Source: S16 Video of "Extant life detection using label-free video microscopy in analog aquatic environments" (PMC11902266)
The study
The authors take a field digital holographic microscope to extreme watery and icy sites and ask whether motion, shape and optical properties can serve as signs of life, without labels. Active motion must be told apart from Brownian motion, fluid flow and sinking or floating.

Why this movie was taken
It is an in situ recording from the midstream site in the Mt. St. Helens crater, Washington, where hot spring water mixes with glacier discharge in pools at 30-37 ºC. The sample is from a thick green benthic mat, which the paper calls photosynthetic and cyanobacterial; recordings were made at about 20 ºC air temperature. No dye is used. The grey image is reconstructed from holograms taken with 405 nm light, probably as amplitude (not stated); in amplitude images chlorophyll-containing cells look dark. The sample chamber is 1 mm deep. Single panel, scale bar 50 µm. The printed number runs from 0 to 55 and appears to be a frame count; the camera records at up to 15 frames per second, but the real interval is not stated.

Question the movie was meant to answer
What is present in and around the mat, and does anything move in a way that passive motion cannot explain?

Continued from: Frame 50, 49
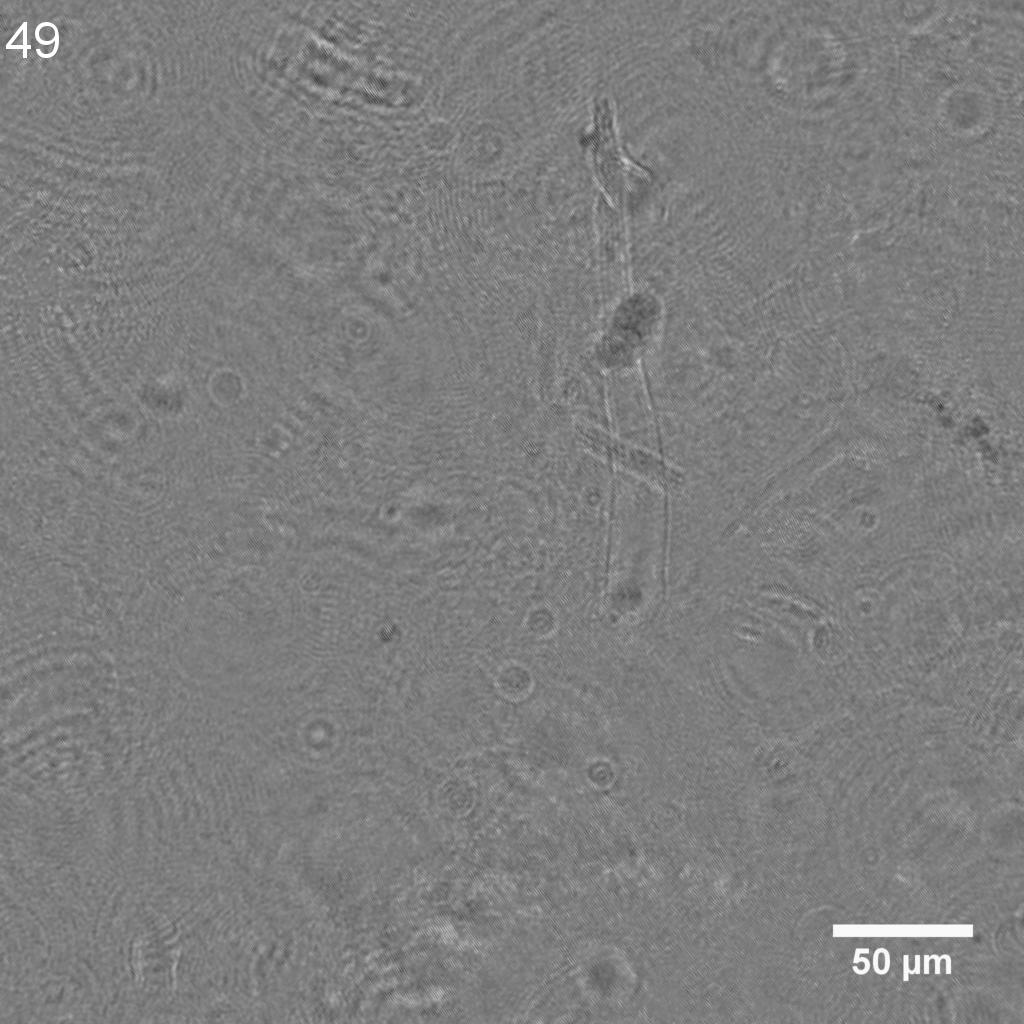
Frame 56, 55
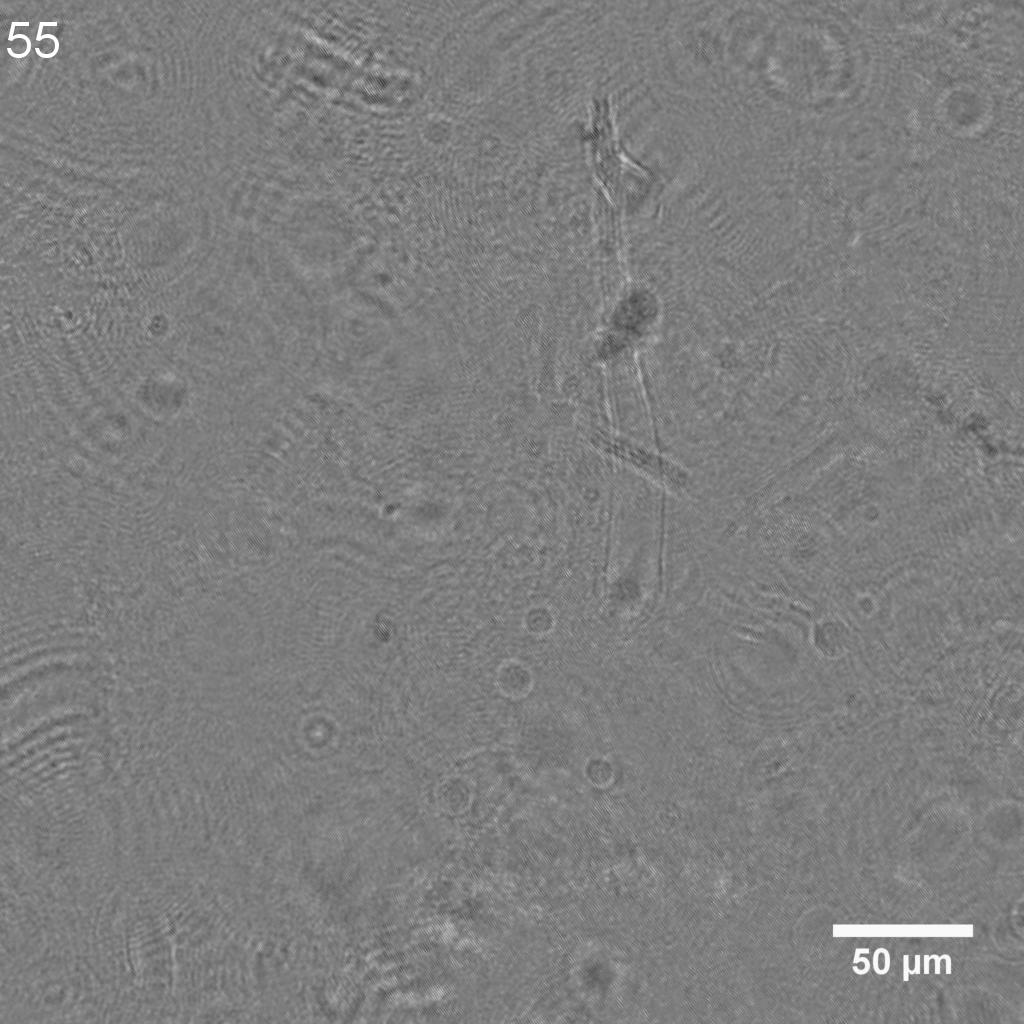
At least four cells are still swimming at the end, and they move in different directions at once. The clearest continues on a nearly straight path away from the tube, covering about 33 µm in six frames, while its ring contracts into a small dark body about 7 µm wide. It keeps advancing among sharp, nearly stationary neighbours: round bodies below the tube shift only about 1 µm, and a dark body close to its path stays put. Meanwhile the cell that turned last time runs about 40 µm toward the tube, and two ringed bodies near the curved rod diverge, one moving toward the rod and the other about 32 µm away from it.

A current at another depth could explain one such path, but it would not explain these opposed ones. Brownian motion could not give such long, directed steps. The swimmers are probably flagellated algae or other protists, though no flagella are resolved.

The small second ring fades in place, so it gives no sign of swimming. The tube still tilts passively, while the oblique rod shifts slightly the opposite way, supporting its being a separate object.

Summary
The sample is loose photosynthetic mat material in slowly moving water, with many motile cells swimming around it. In such mats, filaments and secreted polymer hold phototrophs together with the microbes and grazers that feed on what they release.

From 0 to 55 at least a dozen bodies, most of them at other depths and seen as rings, travel on their own paths. One crosses past the tube's lower end and leaves by 14; another enters near the narrow end, crosses the tube's outline at 28-31 and continues, about 300 µm in all. A third runs about 360 µm up the far side from 21 to 46. The swimmer that becomes sharp after 47 can be followed from 2, over about 270 µm.

The mat material behaves passively. Round bodies below the tube drift together, about 7-8 µm over the whole movie. The curved rod blurs as it leaves the reconstructed depth, with no clear gliding. The tube narrows steadily to roughly half its apparent width, while its two largest dark bodies stay about 100 µm apart, as attached cells or contents would. The oblique band crosses near perpendicular at about 10, tilts again and projects past the walls from 42, so it is probably a separate rod.

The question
The movie answers this well for motion and only partly for identity. Passive motion very probably cannot explain the swimmers: they cover about 2 to 14 µm per frame, move in opposite directions in the same water, and turn singly, while the shared drift of small bodies averages about 0.14 µm per frame. The swimmer that comes nearest to focus is about 7 µm wide, and another about 4 µm, so flagellated algae or other protists are likely. At the camera's top rate the speeds would be roughly 30-200 µm per second, in the range known for flagellates, whose median is 127 µm per second [PMC6634970]. The true interval is unknown and uneven: all swimmers jump together between 27 and 28, so frames are probably missing.

Without dye or spectra the movie cannot name the tube, rods, kinked strand or round bodies, or separate every still cell from a grain. Stillness here does not show that a body is lifeless.

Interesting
1. The tube is probably a flattened, empty sheath or cell wall. A round cylinder rolling about its long axis would keep its width, but this one narrows from about 25 to 12 µm above and 32 to 20 µm below, as a ribbon turning edge-on would. Fairly confident, although tilt and focus contribute. Test: reconstruct all depths, then stain for cellulose or sheath polysaccharide and image chlorophyll in the dark bodies, which may be surviving or colonising cells.

2. One swimmer creeps at about 2 µm per frame until about 42, then turns back and speeds up to about 8 µm per frame. It could be steering or leaving a feeding or resting state; fairly confident that the cell turns, low confidence in why. Part of the earlier slowness could be swimming along the viewing axis. Test: track it in three dimensions with timed frames, with light and nutrient gradients switched on and off.

3. A small dark body below and beside the tube drifts about 15 µm from 0 to 55, twice as far as nearby round bodies but in the same direction. Depth-dependent flow is likelier than slow motility; low confidence. Test: track it in three dimensions, before and after fixation.

